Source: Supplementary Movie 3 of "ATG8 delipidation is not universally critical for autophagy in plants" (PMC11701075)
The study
The authors ask what removal of lipid from the autophagy protein ATG8 by the protease ATG4 contributes to autophagy in Arabidopsis thaliana and a green alga, using mutants and modified ATG8.

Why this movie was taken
It is a whole-seedling carbon-starvation test. Seeds on sucrose-free medium were photographed by a SPIRO plate-imaging robot under normal light, then about 4 days of darkness (green LED for photographs), then about 4 days of light again (recovery). Left plate (2), left to right: WT, atg4a/b, WT with ATG8E ΔC. Right plate (4): atg4a/b with ATG8E ΔC, then atg5 with ATG8E ΔC. atg4a/b lacks both ATG4 proteases; atg5 cannot lipidate ATG8; ATG8E ΔC is EosFP-tagged ATG8E made already truncated. These are ordinary photographs; no fluorescence is shown. Printed clock: 0 to 298 h, 181 frames; the paper gives hourly photographs, so the frame interval in this file is uncertain. Phase label at lower right; 1 cm mark on the holders.

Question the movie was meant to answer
How do the roots and shoots of each genotype grow before, during and after carbon depletion?

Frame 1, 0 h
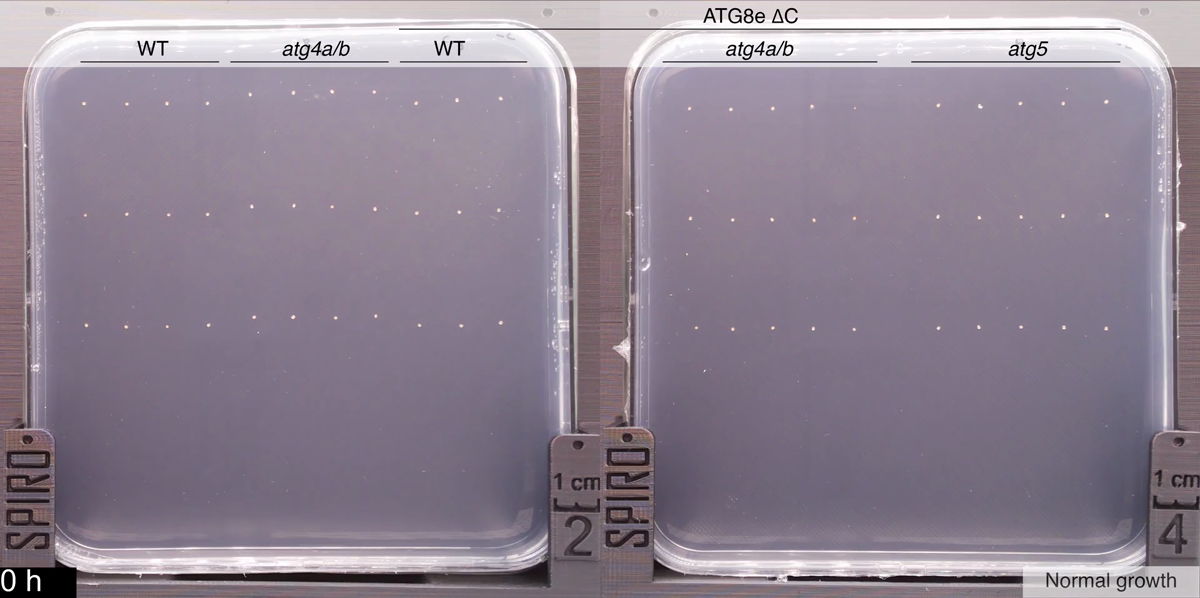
These are Arabidopsis seeds of five genotypes, each an embryo packed with oil and protein. On sucrose-free medium a seedling lives first on those reserves, then on photosynthesis, so prolonged darkness will cut off its carbon. Starved plant cells normally turn to autophagy: ATG8 is attached to the lipid phosphatidylethanolamine on a growing membrane, which closes around cytoplasm and delivers it to the vacuole, where its breakdown yields amino acids and other fuel.

ATG4 acts on ATG8 twice, first trimming its C-terminus to expose the glycine that takes the lipid, later cutting the lipid off again. ATG8E ΔC comes pre-trimmed, so in atg4a/b it should be lipidated but not delipidated. If those seedlings withstand darkness like WT, delipidation is dispensable for this response; if they fail like atg4a/b, it may be needed. In atg5, which cannot lipidate ATG8, the same construct should give no rescue, while WT carrying it tests whether the transgene itself does harm.

At 0 h the seeds are ungerminated: each is a compact speck in its row, with no radicle or green cotyledon visible. Growth has yet to begin, so the genotypes cannot yet be told apart; differences in germination timing will matter when root lengths are compared later.

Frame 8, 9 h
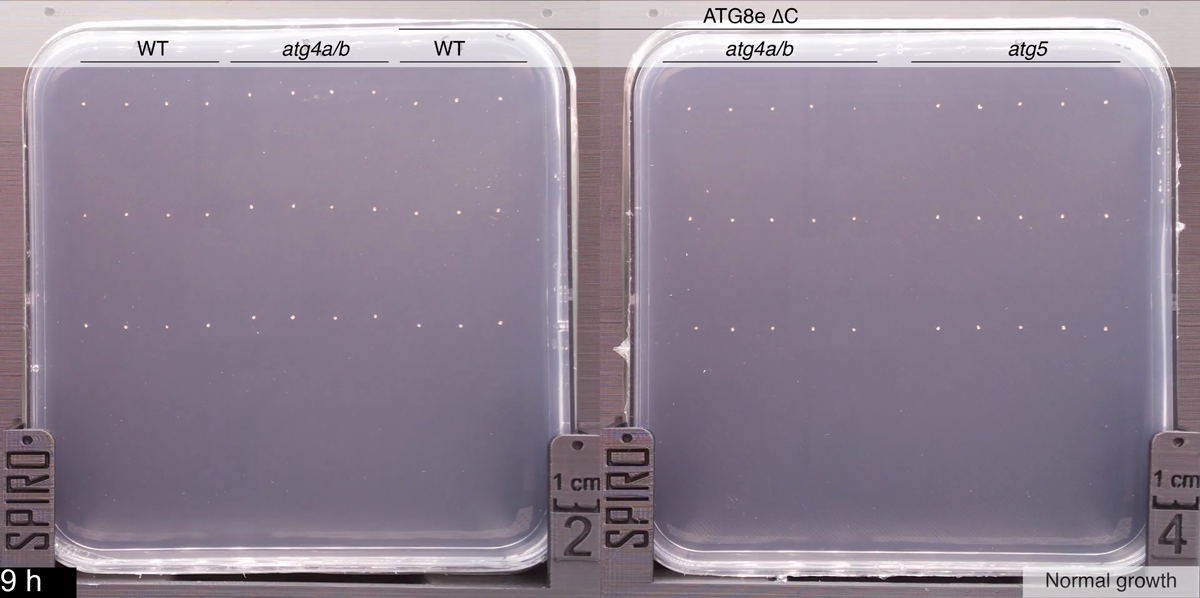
The seeds have not visibly germinated after 9 h in the light: in all five genotypes each remains a compact speck in its place, with no radicle through the seed coat and no green cotyledon. That is expected, because Arabidopsis seeds usually need a day or more in light and warmth before the radicle emerges.

The work at this stage is hidden inside the seed and can only be inferred. The embryos are probably hydrated, respiring and making new proteins, while light acting through phytochrome raises gibberellin relative to abscisic acid. In other studies this loosens embryo and endosperm walls until the radicle can push through. Oil breakdown mostly feeds growth after that point.

No genotype has a visible head start, but at this resolution small differences in seed swelling would be missed. The seeds still live on maternal reserves, so their lack of growth says nothing yet about ATG4 or ATG8 lipidation.

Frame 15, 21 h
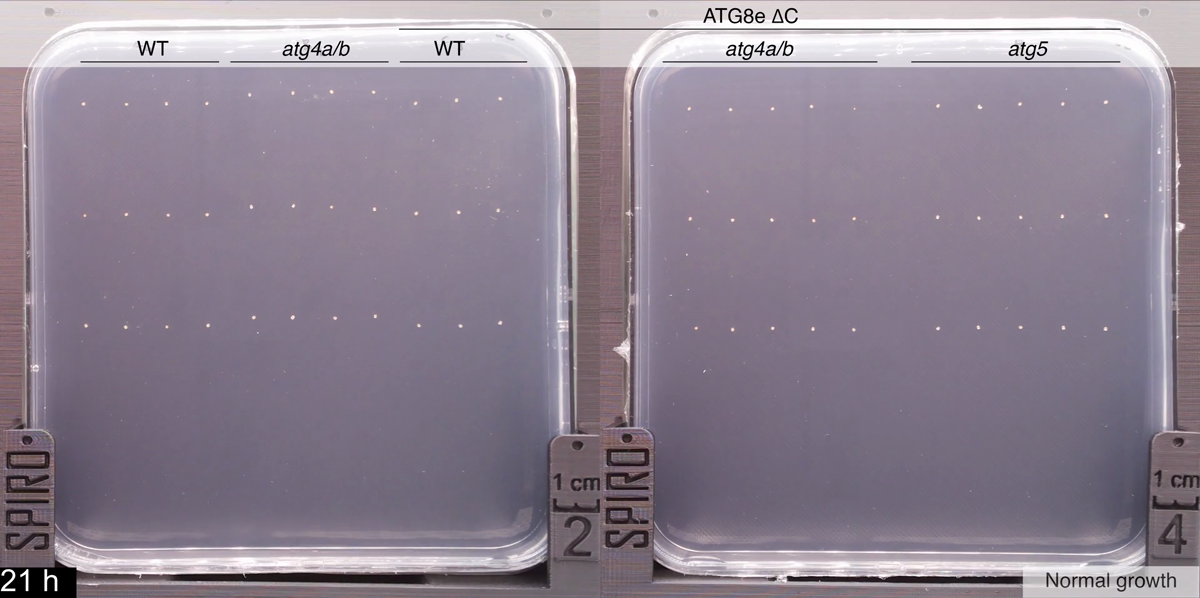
The seeds have passed through their first night without visibly germinating. The plates were dark by 13 h, still dark at 19 h and lit again by 21 h, so this is the ordinary night of a day-night cycle within "normal growth", not the starvation treatment. In all five genotypes the seeds remain compact specks, with no radicle or green cotyledon.

This short darkness should cost the embryos little carbon, since they do not yet photosynthesise appreciably and respire stored reserves in light or dark. Nor need it stop germination: in other studies, active phytochrome formed during the day persists long enough to keep promoting gibberellin synthesis in darkness. The embryos are probably still building growth potential and weakening the endosperm around the radicle tip.

No line is visibly ahead or delayed, so neither loss of ATG4 or ATG5 nor the ATG8E ΔC transgene has yet produced a visible difference. Established seedlings normally bridge such nights on leaf starch; the later days of darkness should outlast that supply.

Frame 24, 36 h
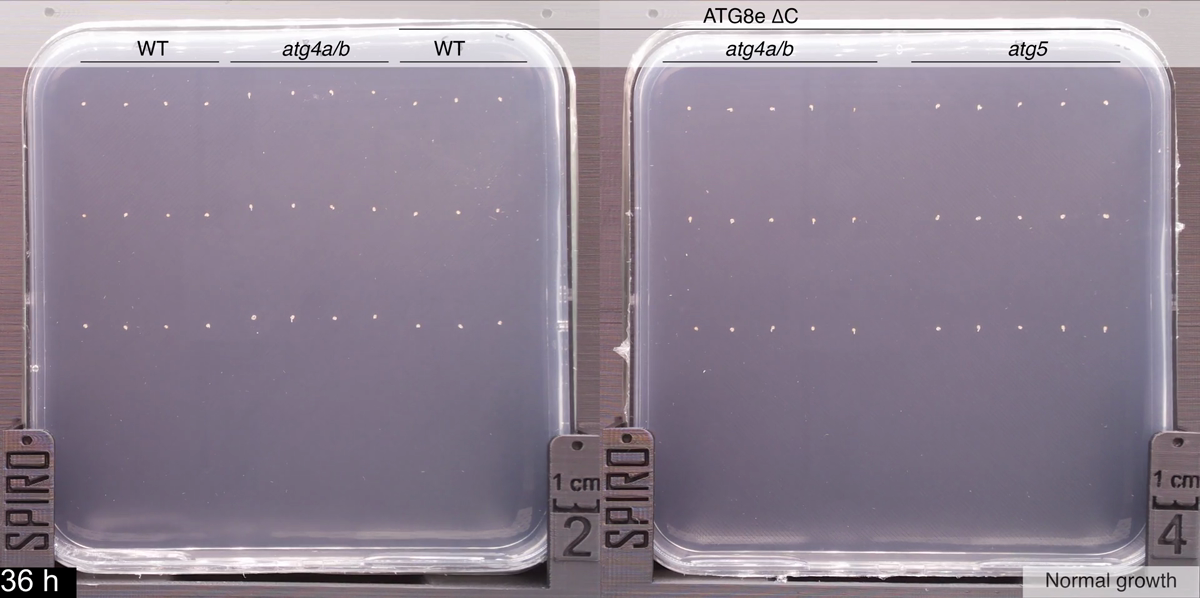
The first embryos are germinating: after compact outlines through 28 h, some seeds look slightly elongated from about 31 h, and by 34 to 36 h several bear a short stub, most likely the radicle. The clearest are in atg4a/b and in atg4a/b with ATG8E ΔC, with smaller ones in atg5 with ATG8E ΔC; both WT groups have changed less. Several stubs point down the plate, although gravity sensing cannot yet be separated from seed orientation.

In other studies, this first protrusion comes mainly from water-driven elongation of existing cells at the hypocotyl-radicle junction, as the endosperm cap weakens and ruptures, rather than from cell division.

Emergence in atg5 suggests germination does not require ATG8 lipidation, and in atg4a/b that it does not require ATG4. The mutants' slight lead is probably no more than seed-batch age or maternal provisioning, but even a few hours' head start would affect later root lengths. No cotyledons are visible, so these embryos still depend on reserves.

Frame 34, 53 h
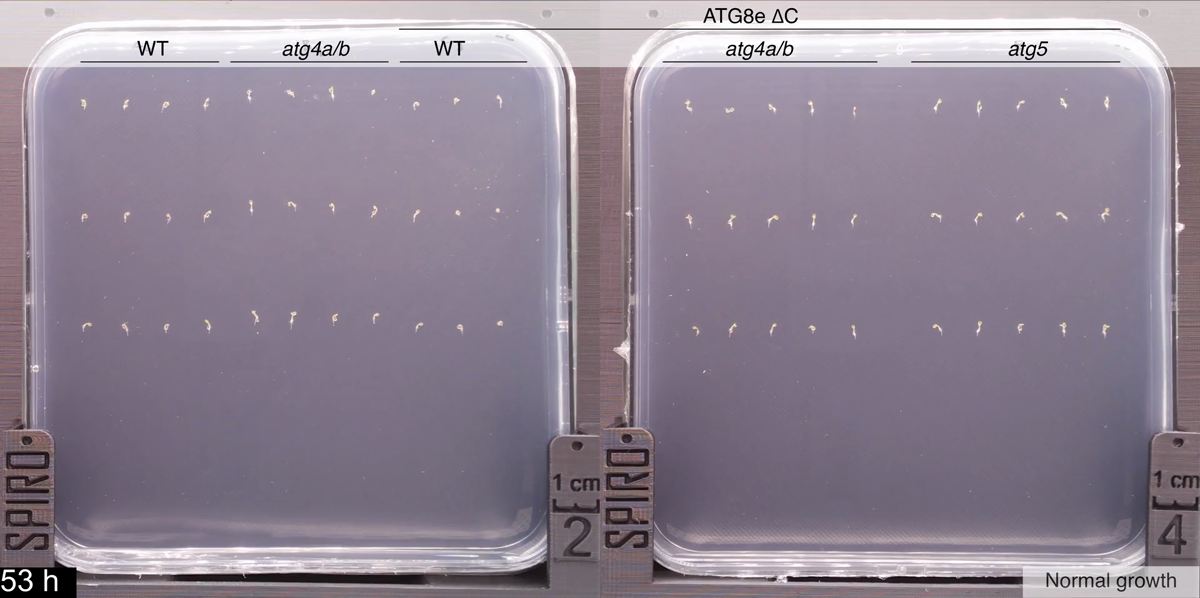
Nearly all the embryos have now germinated and become seedlings, each extending a primary root and probably a hypocotyl that cannot yet be told apart. Elongation continued through the night (39 to 44 h) and is plain by 53 h, when the longest seedlings measure a few millimetres. In other studies, stored oil fuels this stage: β-oxidation and the glyoxylate cycle supply sucrose, which would explain growth without light or added sugar.

Many axes leave the seed sideways and then arch down the plate, stronger evidence for gravitropism than the stubs at 36 h. Starch-filled amyloplasts in the root cap probably settle and redirect auxin to the lower flank, where it slows elongation.

atg4a/b, with or without ATG8E ΔC, and atg5 with ATG8E ΔC remain somewhat ahead of both WT groups, so early growth needs neither ATG4 nor ATG8 lipidation. A couple of WT seeds carrying ATG8E ΔC still look compact; with so few seeds, this does not establish transgene harm. Expanded cotyledons are not yet distinguishable.

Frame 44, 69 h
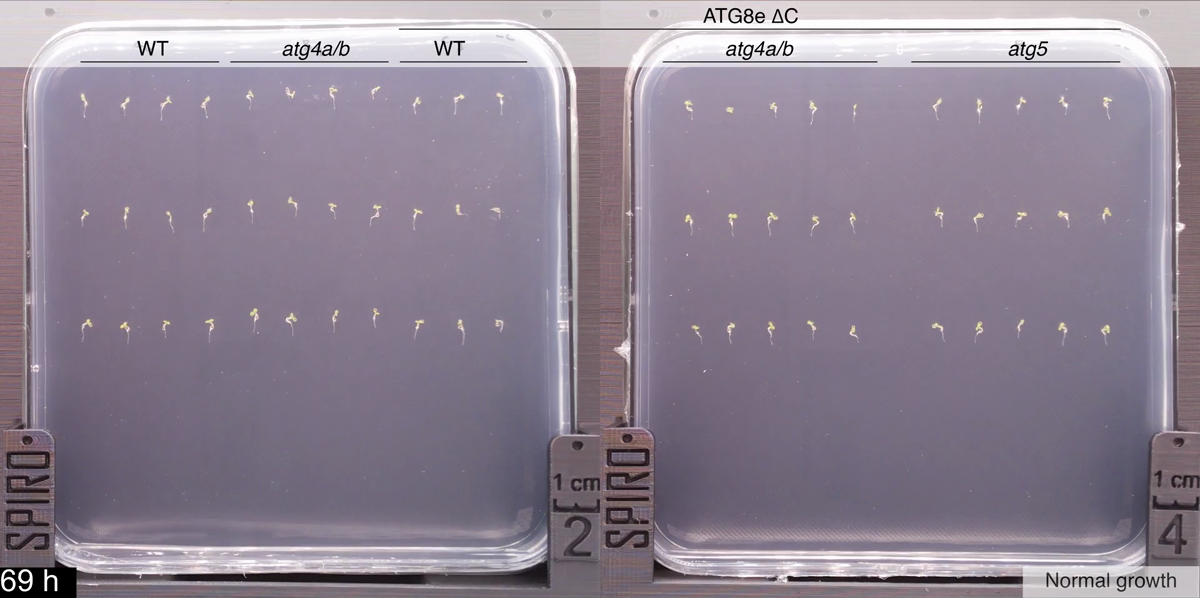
The seedlings are beginning the shift from living on stored oil to photosynthesis. By 69 h many have shed or pushed aside the seed coat and carry opened, yellow-green cotyledons above a paler axis, a change seen in all five genotypes. Chlorophyll synthesis in flowering plants needs light, so the cotyledons probably greened around the night seen from 61 to 66 h, before dusk and again after dawn, as plastids matured into chloroplasts. Their contribution to carbon is probably still small.

Roots lengthened through that night, and many now hang down the plate as thin threads, probably driven by cell elongation and by new cells from the tip meristem. The WT groups have caught up: several WT roots match or exceed those of atg4a/b, so the mutants' lead was transient. The late WT seeds carrying ATG8E ΔC have also germinated, which argues for delay rather than inviability. One atg4a/b seedling with ATG8E ΔC remains stunted, too few to blame on genotype.

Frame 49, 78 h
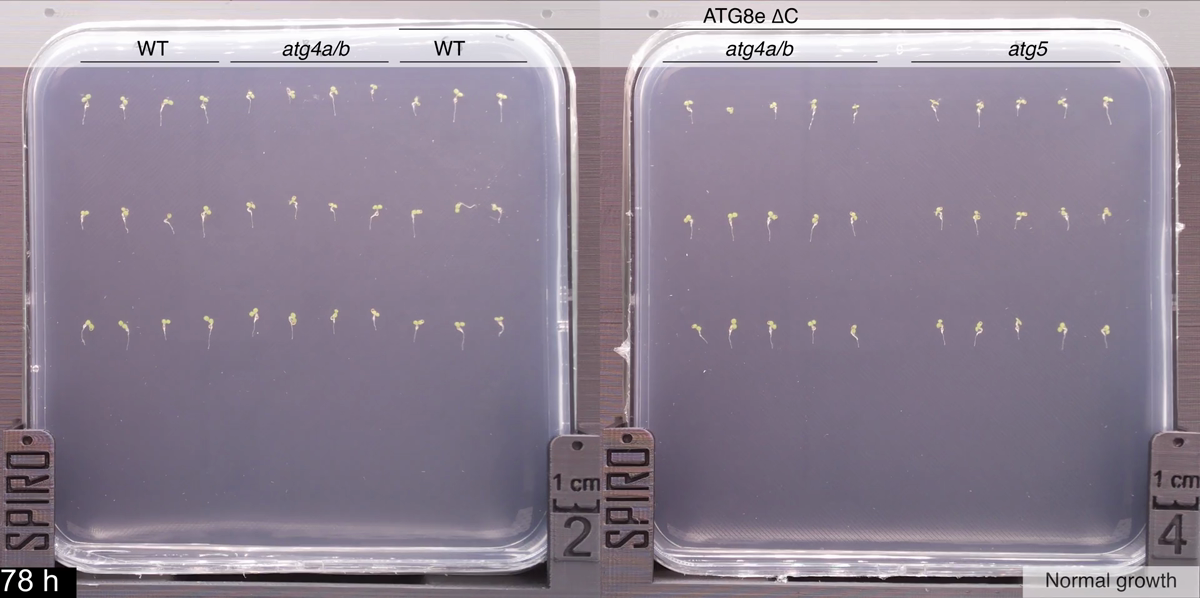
The seedlings are building their photosynthetic organs. Through this stretch of daylight, cotyledons in all five genotypes opened further, broadened into paired rounded lobes and became greener. In other studies, this expansion comes mostly from enlargement of embryonic cells while chloroplasts mature, so photosynthesis is probably taking over from oil as the carbon source. Neither ATG4 nor ATG8 lipidation is needed to reach this stage.

Primary roots lengthened only modestly, by about a millimetre in the clearer cases, and mostly downward. Several WT roots now look slightly longer than those of atg4a/b, but overlap and thin, faint tips prevent a firm ranking.

The late WT seedlings with ATG8E ΔC now have green cotyledons, supporting delay rather than inviability. One of them has sent its root sideways, perhaps because the tip has poor contact with the agar; a single case is not evidence of a gravitropic defect. The stunted atg4a/b seedling with ATG8E ΔC has barely grown.

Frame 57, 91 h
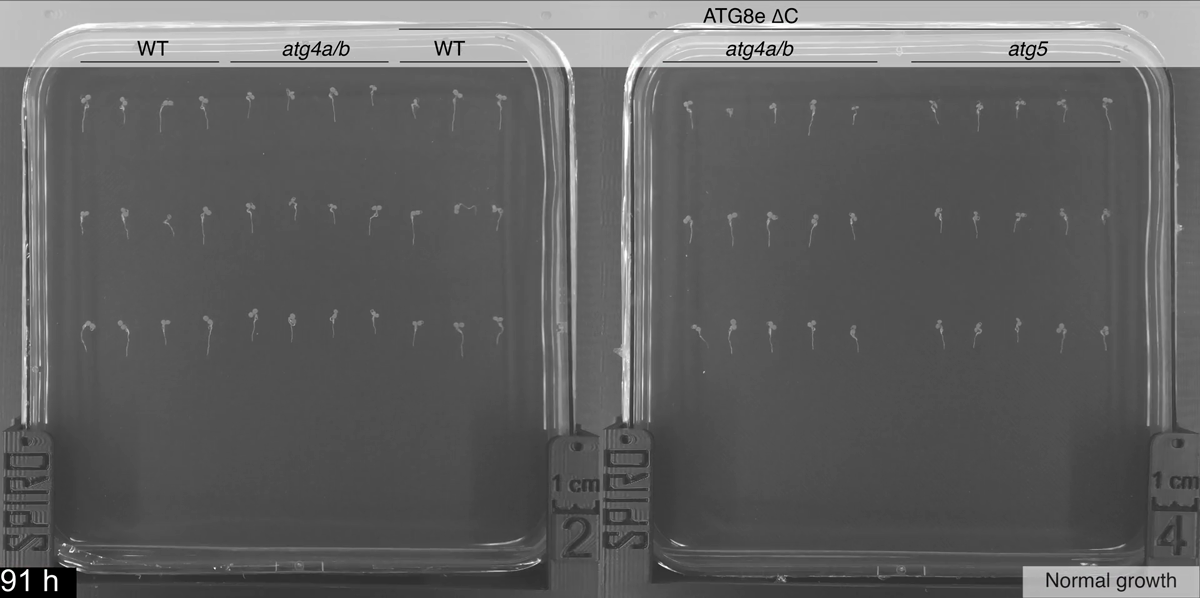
The seedlings are passing another ordinary night, probably the first in which a useful part of their carbon comes from photosynthesis. They had light until at least 84 h and were dark by 86 h. If the new cotyledons made starch by day, they are probably breaking it down to sugar now, with leftover oil helping; neither store is visible here.

The clearer primary roots end up about a millimetre longer in most lines and about half that in atg5 with ATG8E ΔC. Most of that was gained before dusk, at roughly 0.1 mm per hour, with only a few tenths of a millimetre at most during the night. In other studies, sucrose exported from illuminated cotyledons drives root growth at this age, so slow growth on sugar-free medium is plausible.

Cotyledons stay open in every line, but greenness cannot be judged at night. No genotype falls visibly behind. The sideways root in WT with ATG8E ΔC has now turned its end down the plate, first faintly at 83 h and plainly by 91 h, so it can still sense and respond to gravity.

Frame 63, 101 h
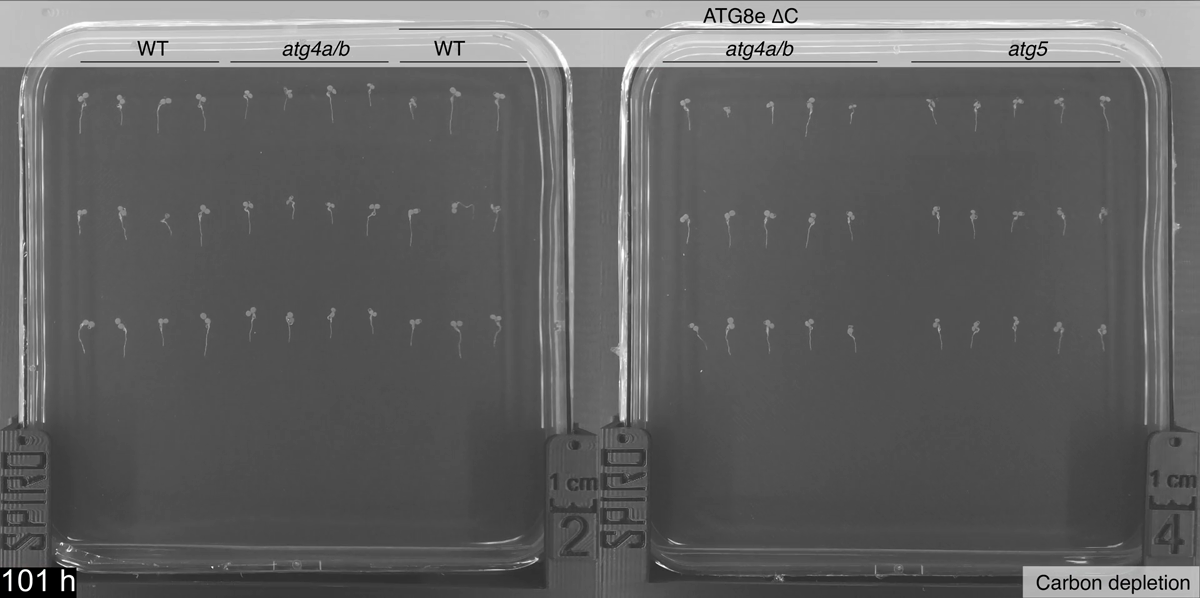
The seedlings have just lost their carbon supply. They were lit again at 93 and 94 h, with open yellow-green cotyledons in all five genotypes, and in that short morning the roots moved again, by about 0.4 mm in both WT groups and 0.2 mm in the others. By 96 h they were dark, the phase became "carbon depletion", and root advance stopped at once.

This quick start and stop suggests that root growth at this age follows fresh photosynthate closely. Starvation also began after only a few hours of light following a night, so leaf starch was probably only partly refilled and may run out sooner than after a full day.

From 96 to 101 h cotyledons stay open and roots show no clear gain in any line. That alone does not mark a starvation response, since roots were also nearly static during the preceding night. As starch, sugars and leftover oil fall, low energy in other plant studies activates SnRK1, which restrains TOR and induces autophagy (PMC5544219); none of this is visible here. WT, atg4a/b and atg5 groups remain similar in form, so this is effectively the baseline.

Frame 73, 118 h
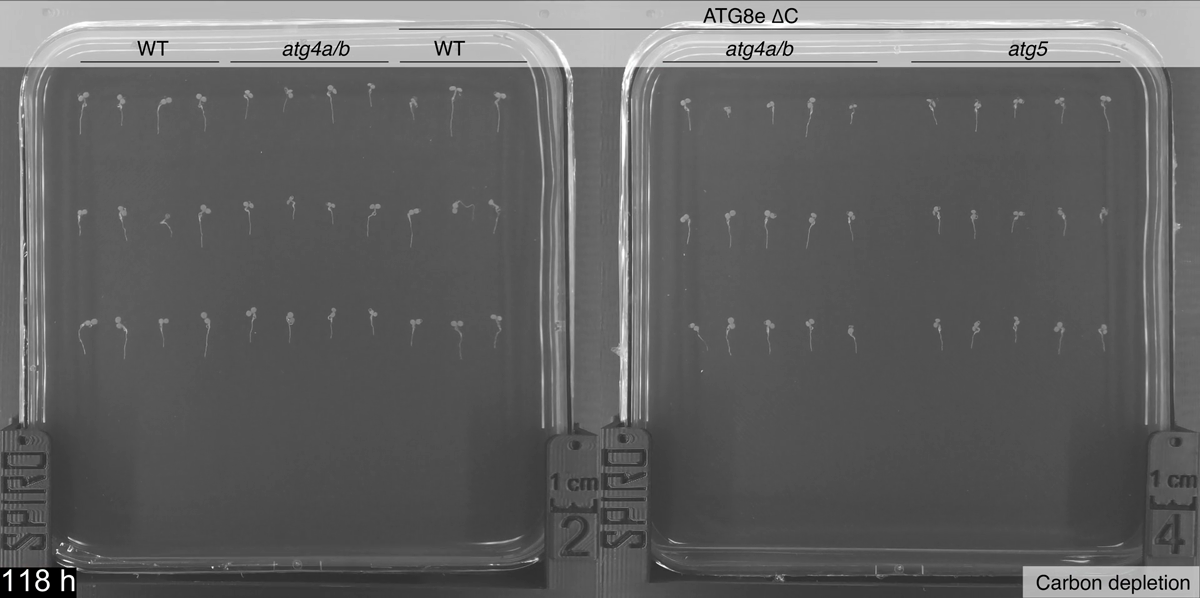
The seedlings have almost stopped root growth after roughly a day without photosynthesis. From 101 to 118 h primary roots gain about 0.2 mm or less in most seedlings of all five genotypes, and cotyledons keep their size and open form. At about 117 h they also miss an expected dawn; in other studies, starch is nearly gone by dawn, and sugar shortage then curbs growth through SnRK1 and TOR. The short day before this darkness probably brought that point earlier.

The shoots of some WT seedlings, with or without ATG8E ΔC, are not quite still: their hypocotyls begin to lift or bend, most plainly in one WT seedling with the construct whose folded shoot rises clear of the root. Darkness normally stabilises PIF transcription factors, which promote hypocotyl elongation, so a weak version of that response is a likely cause. The atg4a/b and atg5 shoots stay in place.

Roots have stalled in WT as well as in the mutants, so that pause reveals no autophagy defect. The early shoot difference might, but few seedlings show it yet. Chlorophyll loss cannot be judged under green light, so unchanged form does not prove healthy tissue.

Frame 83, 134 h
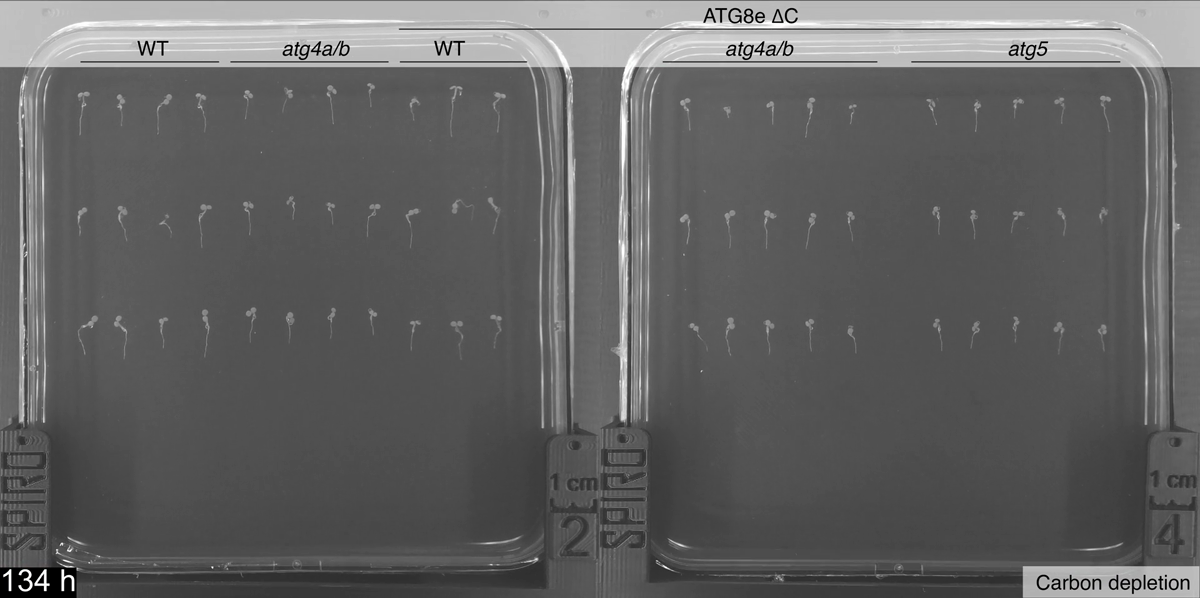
The WT shoots are moving in the dark while the mutant shoots are not. From 118 to 134 h, about half of the WT seedlings, with or without ATG8E ΔC, shift their cotyledons by 0.3 mm or more as hypocotyls bend, straighten or lengthen. Among some forty seedlings of atg4a/b, atg4a/b with ATG8E ΔC and atg5 with ATG8E ΔC, only one or two move that far. Primary roots gain no measurable length in any genotype after nearly 40 h without light.

This is probably a residual dark response of the hypocotyl, paid for with whatever reserve WT can still mobilise. With starch probably exhausted, the cells are presumably respiring leftover lipid and amino acids from protein breakdown, and in other studies autophagy supplies part of that fuel. Poorer fuel supply could therefore explain the still shoots of atg5 and atg4a/b. However, pre-trimmed ATG8E does not restore the movement in atg4a/b, so seed batch, seedling posture or an ATG4 role that the construct does not replace are alternatives.

atg5 and atg4a/b still keep their form, and intact outlines do not show that meristems remain viable.

